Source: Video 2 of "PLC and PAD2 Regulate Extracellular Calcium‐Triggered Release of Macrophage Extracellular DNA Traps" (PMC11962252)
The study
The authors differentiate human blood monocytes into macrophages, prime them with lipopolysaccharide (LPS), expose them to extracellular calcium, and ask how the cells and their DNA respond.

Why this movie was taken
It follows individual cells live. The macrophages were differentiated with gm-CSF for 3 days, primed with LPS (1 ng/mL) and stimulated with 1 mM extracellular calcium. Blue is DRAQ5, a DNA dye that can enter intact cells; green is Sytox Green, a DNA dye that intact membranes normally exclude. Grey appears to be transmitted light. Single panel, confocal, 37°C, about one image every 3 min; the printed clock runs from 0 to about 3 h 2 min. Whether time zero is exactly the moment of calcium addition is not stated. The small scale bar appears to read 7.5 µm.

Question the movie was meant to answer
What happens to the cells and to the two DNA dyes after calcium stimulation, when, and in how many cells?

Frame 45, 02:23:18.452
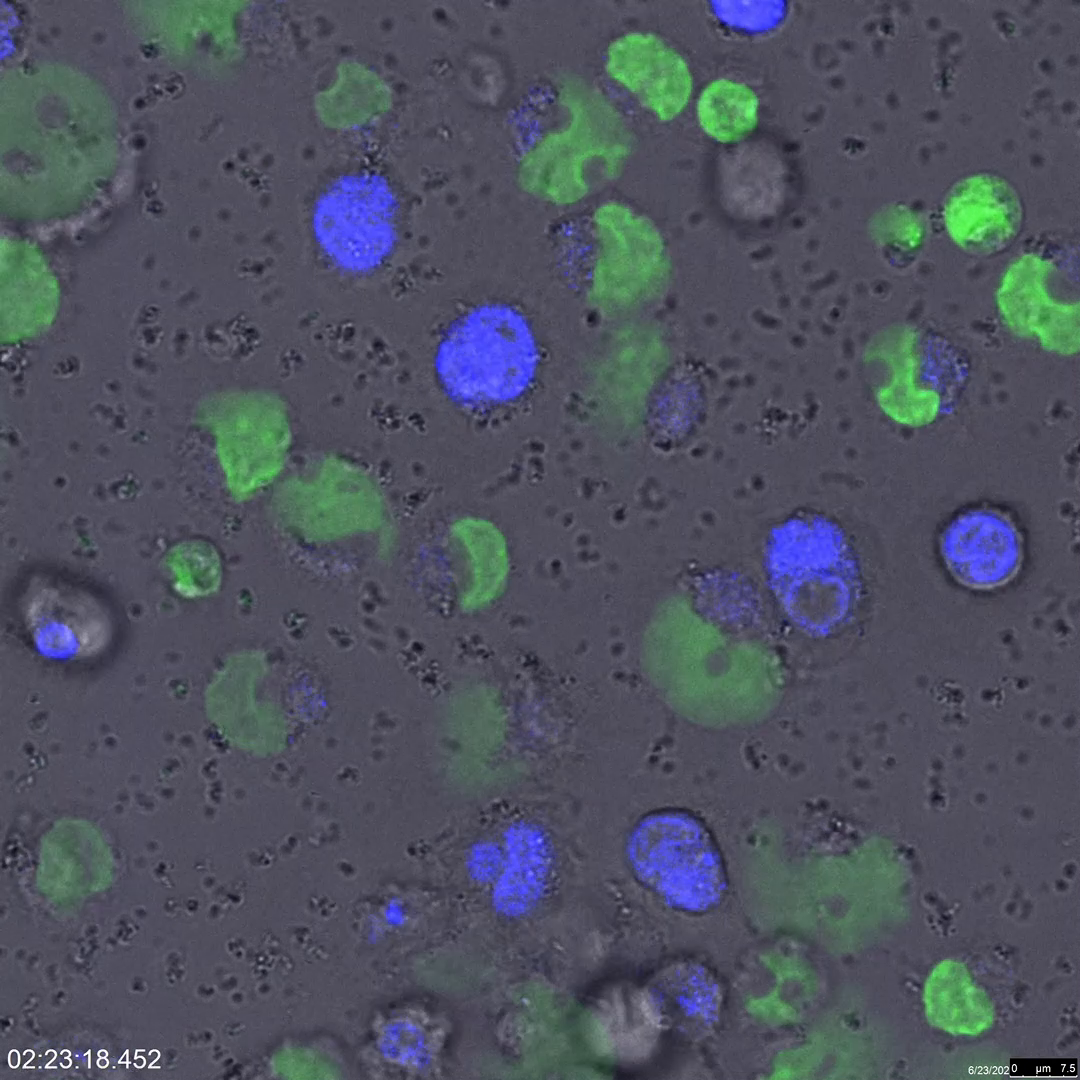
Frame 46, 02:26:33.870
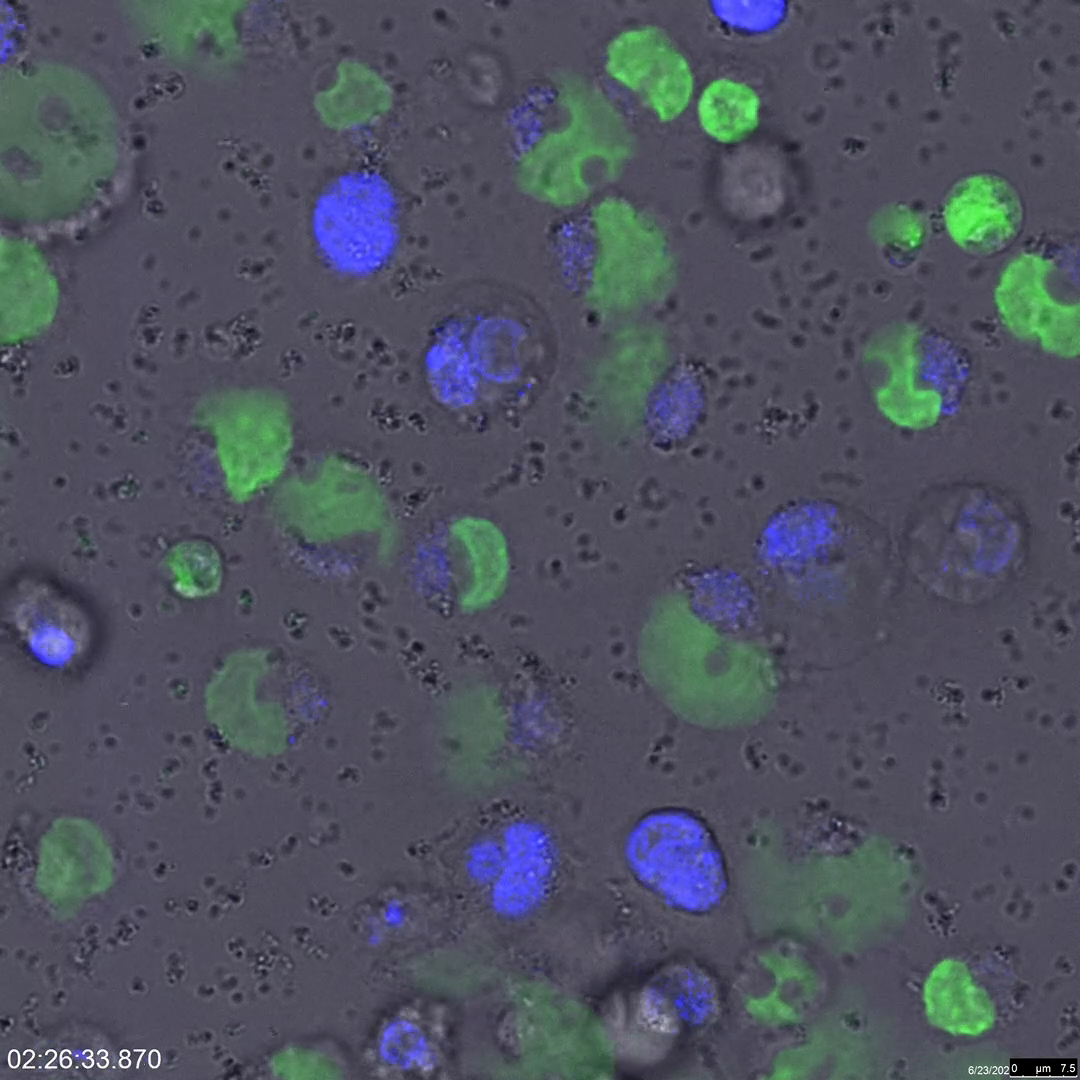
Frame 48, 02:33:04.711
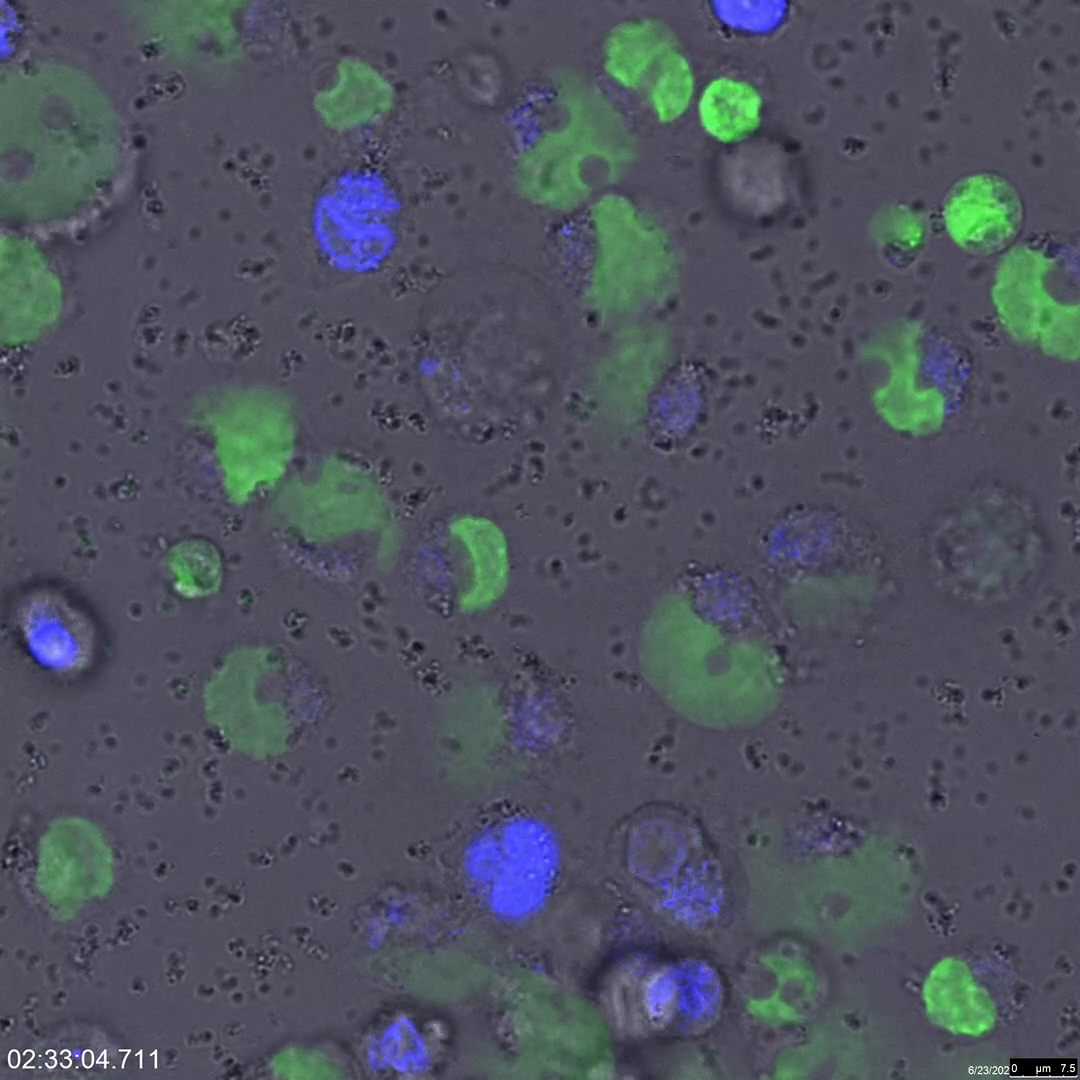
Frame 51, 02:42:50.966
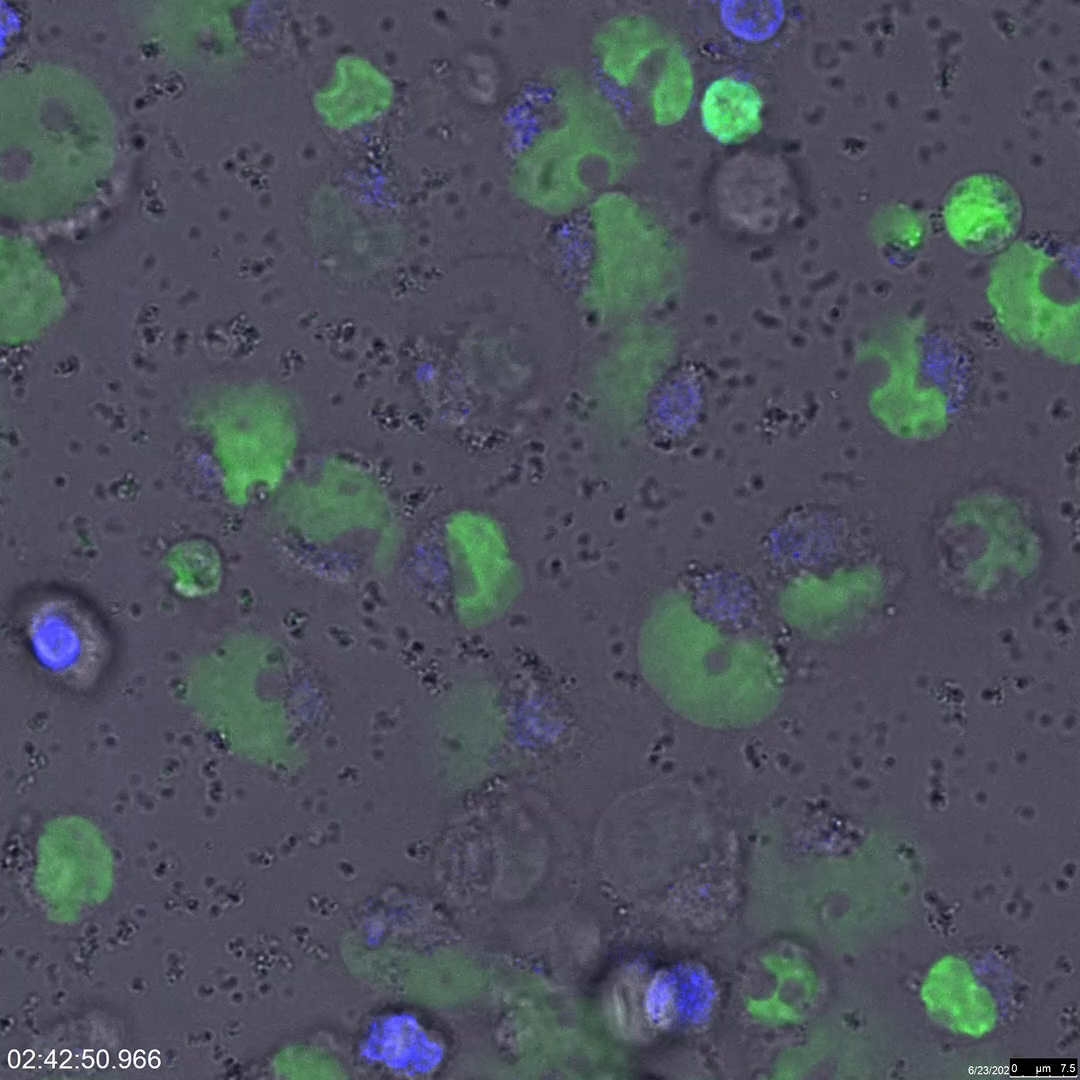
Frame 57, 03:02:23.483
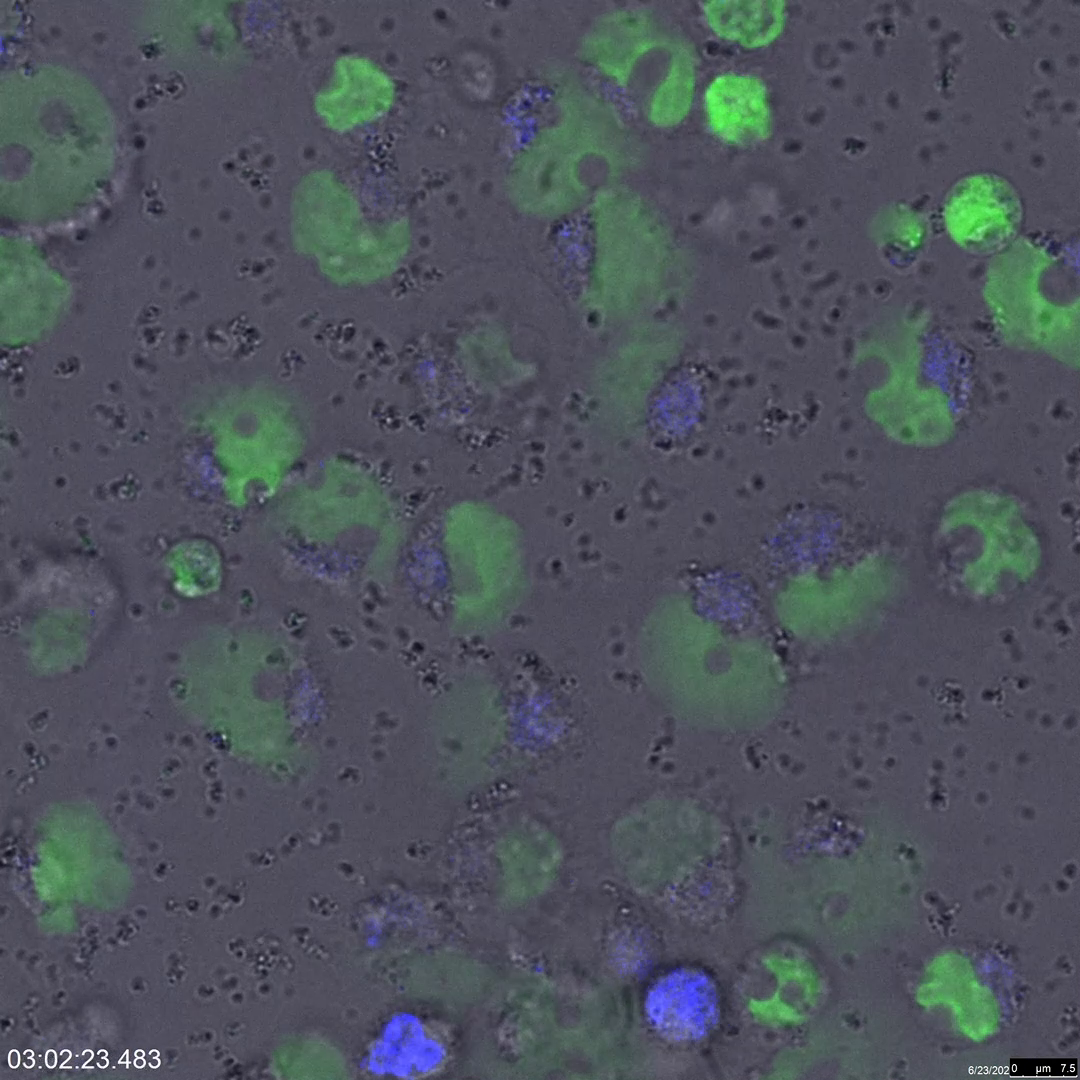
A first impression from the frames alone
Late-dying macrophages seem to wait longer for Sytox after ballooning and stay dimmer than early-dying ones. Seen: the first cell is a ghost at about 62 min and Sytox-positive at 65; the lower cell of the central-right pair, the central cell and the lower-right cell go from ghost to Sytox in about one image and brighten within minutes. Late cells differ: the upper-central cell balloons at 147 and shows a trace only near 160, and the two ghosts above the clump (156-160) are still faint at 182. Exceptions exist, since the lower cell of the upper-left pair and the upper cell of the central-right pair fill faster. Inference: either the pores differ (smaller, or delayed final rupture such as by NINJ1), or DNA exposed earlier has bound most of the free Sytox, so the apparent order of death steps depends on dye supply. Either would change how the ballooning-to-Sytox lag is read.

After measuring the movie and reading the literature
Late-dying macrophages stain weakly, possibly from scarce dye
The 8 macrophages that died last in this one movie took up less than half as much death dye as 18 that died earlier, possibly because exposed DNA had used up much of the dye, although only 3 of the 8 clearly or marginally waited longer and the cause was not tested.

When these macrophages die they balloon, lose DRAQ5 and then stain with Sytox Green. The first reader proposed that the last to die wait longer for Sytox and stay dimmer. I measured 26 cells from one movie. The test that would settle the cause, adding fresh dye late, cannot be run from these files, and no other movie can repeat the measurement.

The dimness is real. Thirteen minutes after lysis, 8 of 8 cells lysing after 140 min were below the median of 18 earlier cells (17 against 52, p=0.0002). The result holds for integrated signal, for cut-offs between 120 and 150 min, and without the three cells the reader named. It is a difference between groups: the earlier cells show no trend, three of them are about as dim as late cells, and one late cell fills quickly.

The longer wait is not general. Two of 8 late cells exceed the earlier range, at 13 and 16 min; a third only reaches its top. Their wait shrinks to 5-9 min when onset is extrapolated, so part of it is slow filling below detection.

A limited dye supply is the best single explanation for dimness, at about even odds. Total green nearly stops rising after frame 45 although 8 more tracked cells lyse, and those cells hold 43% of the signal expected from earlier cells of the same age. From the stated 0.5 uM Sytox in 4 mL, I estimate that the medium above this field holds less dye than its nuclei could bind; cell density and dye stoichiometry are assumed. SYTOX filling is known to scale with concentration, and a bacterial assay already controls for dye exhaustion.

Several results speak against dye supply as the whole story. Old nuclei do not turn down together: their peaks follow their own lysis times, and 7 of 21 were still rising at the end. One initially dead nucleus fades throughout. Cells lysing in the same frame differ six-fold, and neighbouring green does not predict dimness. Late cells may also be a different state, since several had rounded out of focus and carried more DRAQ5. Delayed rupture of the kind seen when NINJ1 is blocked remains possible for two cells and is untested.

The paper reports decondensation before MET release. Its Fig 1D shows a pale ghost at 165 min without comment, and its PicoGreen counts are separate. The lesson is modest: late Sytox brightness in this movie should not be read as degree of rupture.

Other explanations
1. Late-dying cells are a different kind or state, about 25% as main cause of dimness. For: several had rounded out of the focal plane and regained DRAQ5; their DRAQ5 peak before lysis is often higher (350-1120 v 140-560 units, overlapping). Same-time cells differ six-fold. Against: their nuclei are in view when they lyse.

2. Slower permeabilisation or delayed final rupture (NINJ1-like), about 10% for the group, about 35% for the two long-lag cells. For: 13-16 min as ballooned, DRAQ5-poor ghosts with little Sytox. Against: the right-hand cell keeps a balloon outline yet stains after 6.5 min. NINJ1, GSDMD, LDH and membrane dye: untested here.

3. Detection threshold turns slow filling into apparent waiting, about 60% as part of the lag. For: lag shrinks from 23-26 to 13-16 to 5-9 min with more sensitive definitions. Against: cannot explain brightness at fixed age.

4. Bleaching, DNA spreading or focus as cause of late dimness, under 10%: these act mainly on old nuclei; debris sharpness is stable. They do act on old nuclei, which weakens the pool argument.

5. DRAQ5 competition, about 5-10%: 2 uM DRAQ5 is present, but it leaves the nucleus before Sytox appears. Untested.

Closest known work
Nearest, opened: PMC5574961 (passages). Same: SYTOX Green nuclear filling rate and brightness rise with dye concentration, with sites unsaturated at 1-10 uM. Differs: ultrasound-permeabilised tumour cells, no death-order effect. Left as new: only the observation that 8 late-lysing macrophages in one MET movie are dimmer.
Opened: PMC8575126, bacterial lysis assay with a positive control that Sytox Green is not exhausted; same concern, plate reader.
Opened: PMC5007472, perfusion keeps propidium iodide constant; the remedy, not the effect.
Opened: PMC9754625, glycine or NINJ1 silencing preserves ballooned hMDM; supports rival 2 in principle, no death-order comparison in passages read.
Not opened (abstracts only): PMC4425046 (dye competition on DNA), PMC10987646 (NINJ1 in ferroptosis).
None of the search results I looked at reported Sytox brightness against death order.

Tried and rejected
Late waiting as a general rule: rejected, 5 of 8 late cells within the earlier range and the 6th only equals its top.
Smooth fall of brightness with death order: rejected, rho=-0.07 among 18 earlier cells.
One common clock time at which old nuclei turn down: not supported, peak clock SD 19.6 min v age SD 15.1 min, 7 of 21 nuclei still rising. This lowered the dye-supply probability.
Local depletion by neighbours: no correlation, 26 cells rho=-0.12, 8 late cells rho=0.10.
Focus or brightness drift: background constant, sharpness stable.
Misplaced dead-cell reference regions in a check were replaced in a check. Hard-threshold lags in a check were replaced by mask means; extrapolation fails for the 62-min and one 111-min cell.
Punicalagin movie: dead nuclei seem to trade red for blue, but which colour is Sytox is uncertain; not used.

